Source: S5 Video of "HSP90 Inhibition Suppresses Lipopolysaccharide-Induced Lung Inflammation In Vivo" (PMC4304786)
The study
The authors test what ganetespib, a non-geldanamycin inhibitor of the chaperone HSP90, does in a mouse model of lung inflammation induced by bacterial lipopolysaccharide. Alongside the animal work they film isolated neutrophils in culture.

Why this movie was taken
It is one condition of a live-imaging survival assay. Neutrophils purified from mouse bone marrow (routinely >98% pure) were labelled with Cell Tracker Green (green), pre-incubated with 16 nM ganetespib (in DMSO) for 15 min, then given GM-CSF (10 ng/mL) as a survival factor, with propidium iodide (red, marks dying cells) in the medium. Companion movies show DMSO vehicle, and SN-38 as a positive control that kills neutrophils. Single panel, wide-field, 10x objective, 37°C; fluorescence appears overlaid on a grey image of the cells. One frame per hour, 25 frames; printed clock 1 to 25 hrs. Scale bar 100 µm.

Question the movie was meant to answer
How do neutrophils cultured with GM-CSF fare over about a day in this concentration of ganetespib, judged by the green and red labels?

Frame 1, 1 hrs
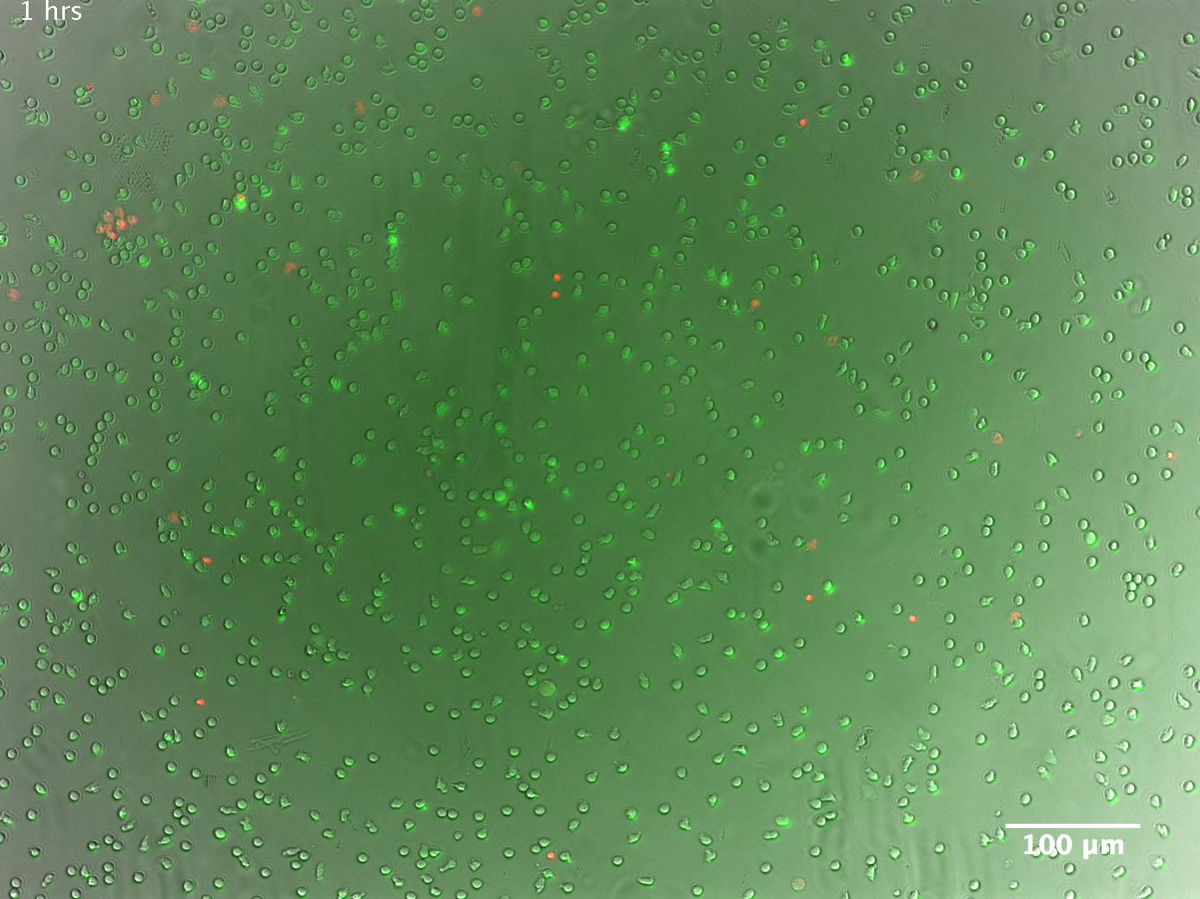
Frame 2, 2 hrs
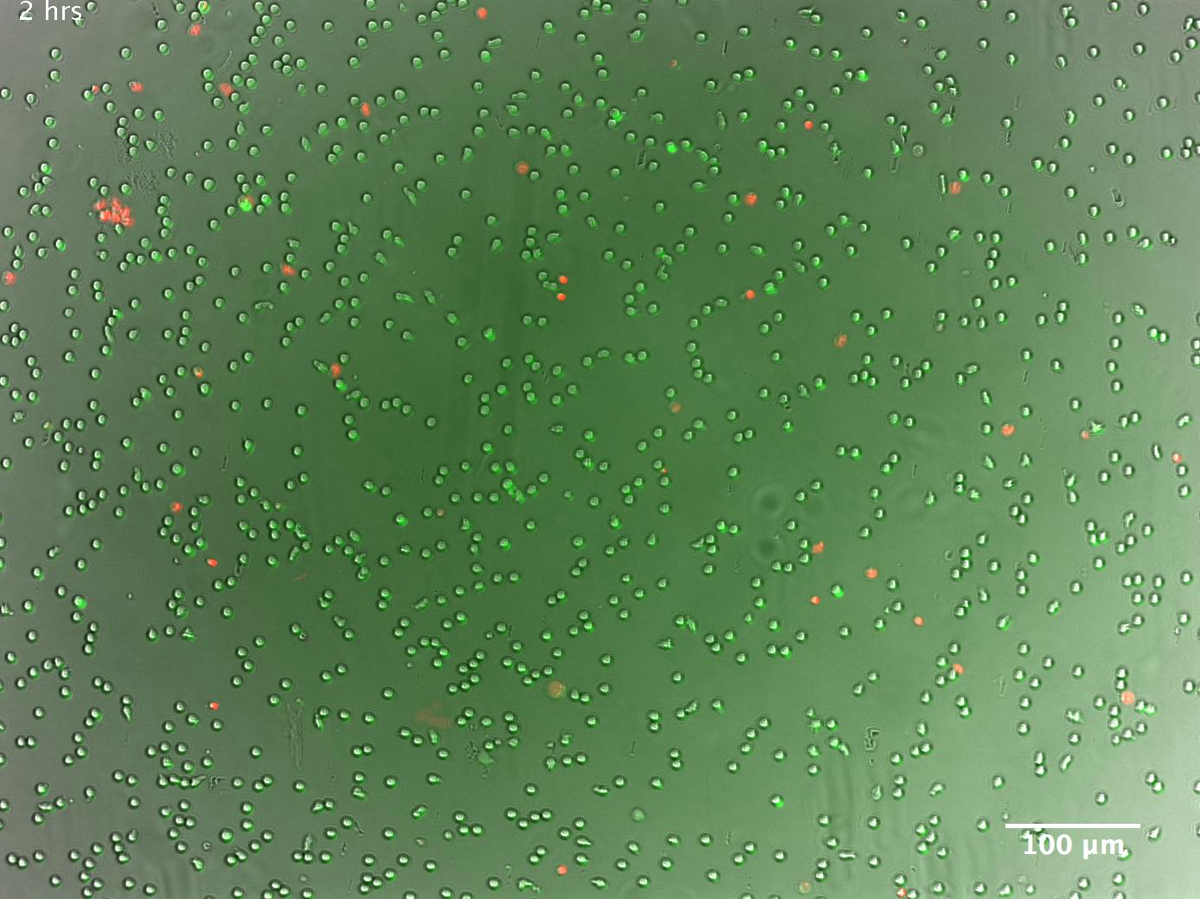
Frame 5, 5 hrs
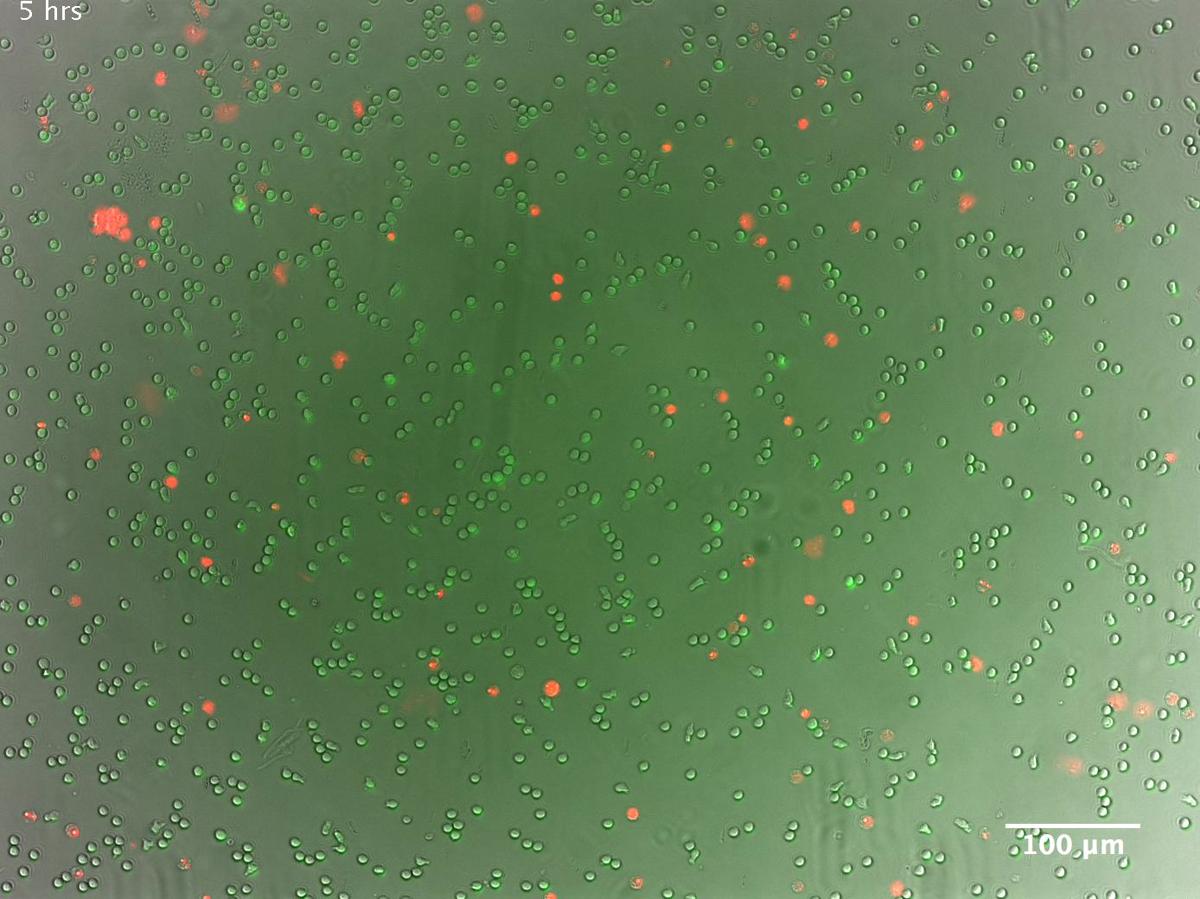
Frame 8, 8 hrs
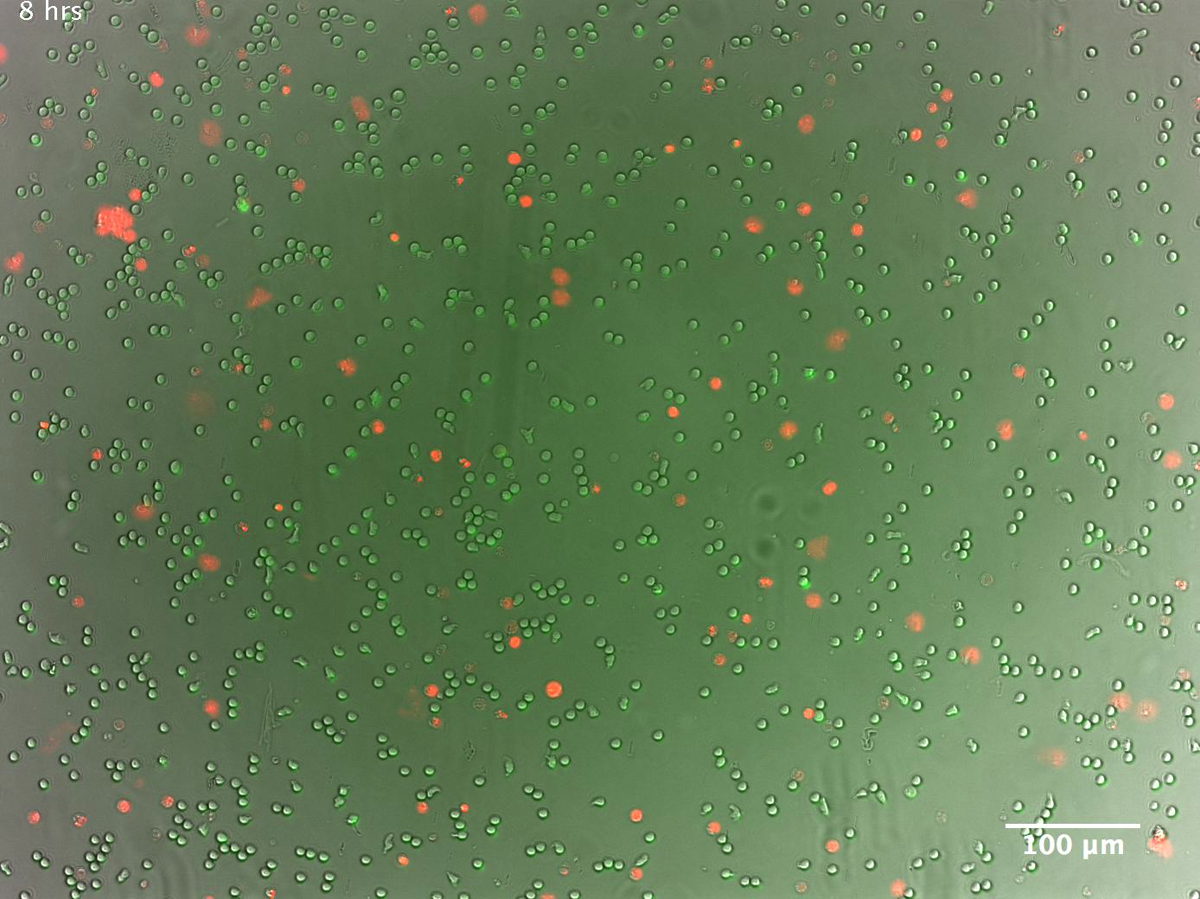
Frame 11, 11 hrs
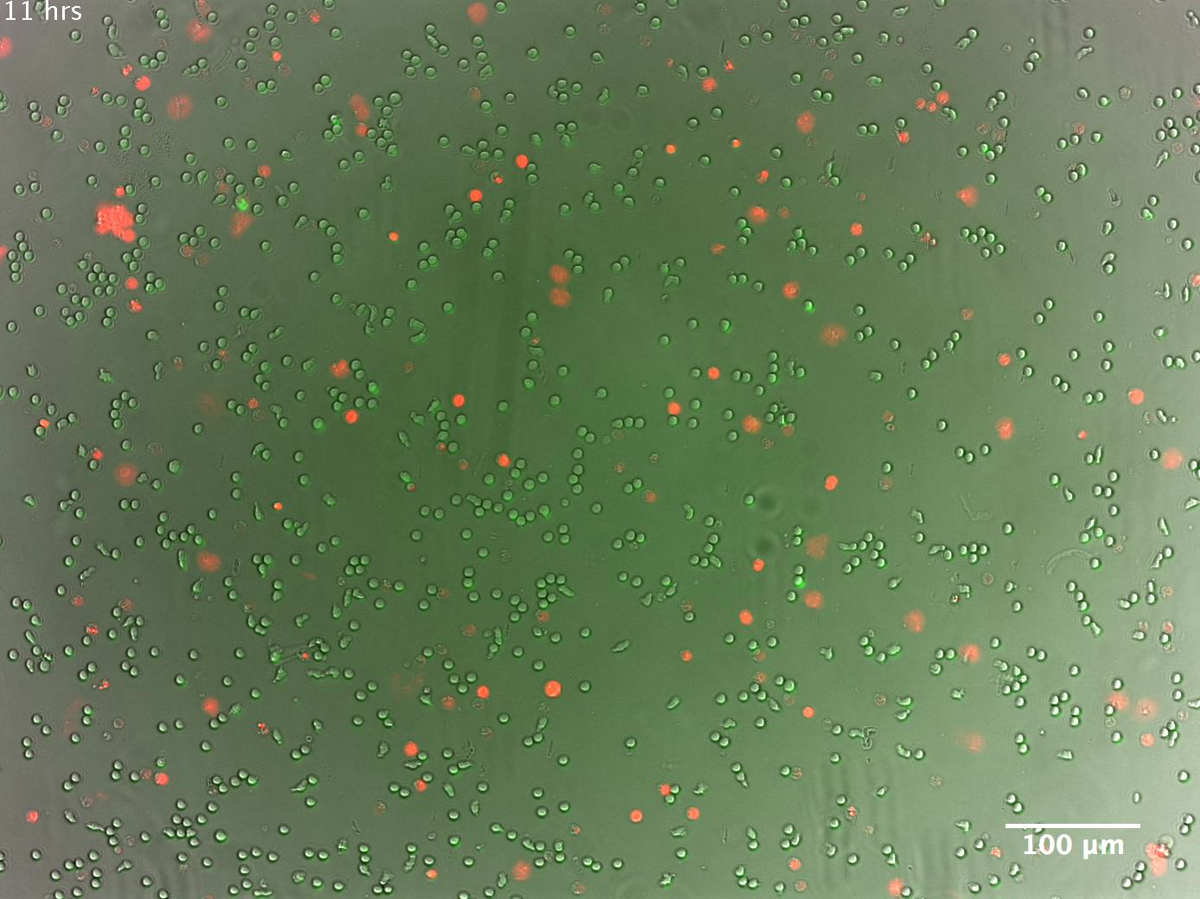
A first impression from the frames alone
A spread corpse jumps several cell diameters in an hour and then stays beside one immobile, label-rich cell for 14 h. Seen: a small body is stained from 1 h, takes a diffuse fan shape by about 5-6 h and creeps slightly to 10 h. Between 10 and 11 h it disappears from its place and a body of similar diffuse triangular look appears roughly 45-50 µm away (estimated from the scale bar), directly against a cell that is brightly Cell Tracker-labelled and has not moved since 1 h. It stays there to 23 h and shifts slightly at 24-25 h. At 23 h a beaded stained body also lies against the same cell. Inference: a survivor may have dragged or pushed the sticky chromatin-rich corpse until it caught on an anchored cell, or the bright cell may be an adhesive or phagocytic contaminant such as a monocyte or macrophage. That it keeps its label while most cells dim makes its identity worth checking. The notes do not mention the event.

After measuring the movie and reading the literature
A dead cell's DNA cloud moves, then stays tethered
In a dish of mouse neutrophils, one stained cloud, probably DNA from a dead cell, shifted about 45 µm within one hour and then stayed beside one stationary, probably damaged cell for 14 hours, swinging around it as if loosely stuck; similar jumps of dead-cell clouds occur in the drug-free control films.

Two things were not tested and limit everything below: no frame exists between 10 and 11 h, and there is no DNase, motility block or surface marker. The cause of the movement, the glue and the bright cell's identity are therefore inferences.

Many dead neutrophils here become pale, spread, low-relief red clouds, as expected of DNA leaking from a broken cell. The first reader said one such cloud jumped to a bright green cell and stayed. The pixels support that, for one cloud and one cell in one movie.

The cloud is stained at 1 h, grows for about 8 h and plateaus. Between 10 and 11 h it moves 61 px, about 45 µm, while the frame hardly shifts and nearby ghosts stay put. Brightness, area and form match. Many clouds share that brightness, so the deciding point is that one large cloud vanished and one appeared unexplained at that step, too large to have formed within an hour.

Afterwards it stayed 18-25 px from the bright cell through 25 h, and at 20-25 h swung around it at nearly fixed radius. Random walks never reproduced this, but that null is generous. Using other real bodies with virtual anchors, 6 of 1,176 anchors gave a similar swing. Tethering is thus favoured but not established: no stained bridge is visible, a small gap usually separates the two, and attachment to the plastic nearby is possible.

Jumps of 40 px or more are ordinary in this assay. Automatic matching found them in all five movies: 16 and 7 in the vehicle films S1 and S4, 3 each in the ganetespib films S2 and S5, and 12 with SN-38. Examples were checked by eye in S1, S2 and S4, and some are repeated hops of one body. The event does not need ganetespib. In S1 and S4 live cells touch moving clouds, which suggests carriage by survivors; fluid movement is not excluded.

The bright cell does not spread, crawl or engulf in 25 frames, and has granular relief with a fading red rim. A damaged cell or doublet fits better than a macrophage.

The source passages and Fig 4 report only percentages of PI-positive cells. The nearest paper opened shows Dictyostelium hauling adherent cargo; DNase evidence shows DNA can bind neutrophil debris. What remains new is one neutrophil-derived example of displacement followed by retention. Practically, hourly films should not assume corpses stay where they died.

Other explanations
1. One corpse dispersed and an unrelated one appeared: 0.03. Signal, area and form match, one vanish and one appearance at that step, and growth takes hours.

2. Drift or spliced frames: below 0.01. Ghosts and the bright cell stay put.

3. Fluid movement rather than cells: 0.2. A thin rod moves independently in the same region, so loose objects do drift; nearby attached ghosts do not. The S2 cloud also travelled about 80 px at 9-10 h with no cell clearly gripping it in the hourly frames, which does not favour either cause.

4. Anchored to the substrate by chance near the bright cell: 0.4. Explains staying and the visible gap; explains the fixed-radius swing less well.

5. Bright cell is a macrophage or monocyte: 0.15. No spreading, crawling or engulfment is seen in 25 frames; it has granular relief and a red upper rim that fades from 5,257 to about 1,000 units. The early rim signal may include green bleed-through. A damaged or dead cell, or a doublet, is likelier (0.7), but no marker was used.

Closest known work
Nearest opened: PMC6364505 (passages). Dictyostelium cells pick up and move cargo by nonspecific adhesion, up to five times their size; leukocytes are named as a prospect. Same: amoeboid cells moving passive cargo. Left as new: a naturally dying neutrophil's cloud as the moved object, then held beside a fixed cell; the mover here is inferred, not seen.

PMC5298345 (opened, passages): DNase disaggregates neutrophil-rich urinary pellets, so DNA can hold neutrophil debris together. Differs: urine, no tracking.

PMC10980821 (opened, passages): spread NET DNA contacts live neutrophils and induces NETosis; no transport in passages read.

PMC5423591 (opened, passages): 3 h live PI imaging of NETosis; no transport in passages read.

PMC4221155 (abstract opening only): free versus anchored NETs in vivo.

PMC10511239 and PMC1716176, abstract openings only: neutrophils clear apoptotic cells by burrowing or engulfing.

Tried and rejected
Brightness as a fingerprint: many clouds plateau near 22,000 units. The first automatic jump search gave 124-338 candidates per movie, mostly small shifts and mispairings; replaced by one-to-one matching with empty-site rules, which may still contain errors and was only partly checked by eye. The windows in a check were sampled every 5 frames and were not set to start at 11 h, so the target was not re-detected there; its own values (radius s.d. 1.8 px, sweep 108°) meet the criteria. Thin rod: tracked separately at 11-12 h, not part of the cloud. Label retention as proof of another cell type: peak green fell 32% against about 41% for the median from 1 to 25 h, with early clipping, so weak. Early scale-bar attempts failed.

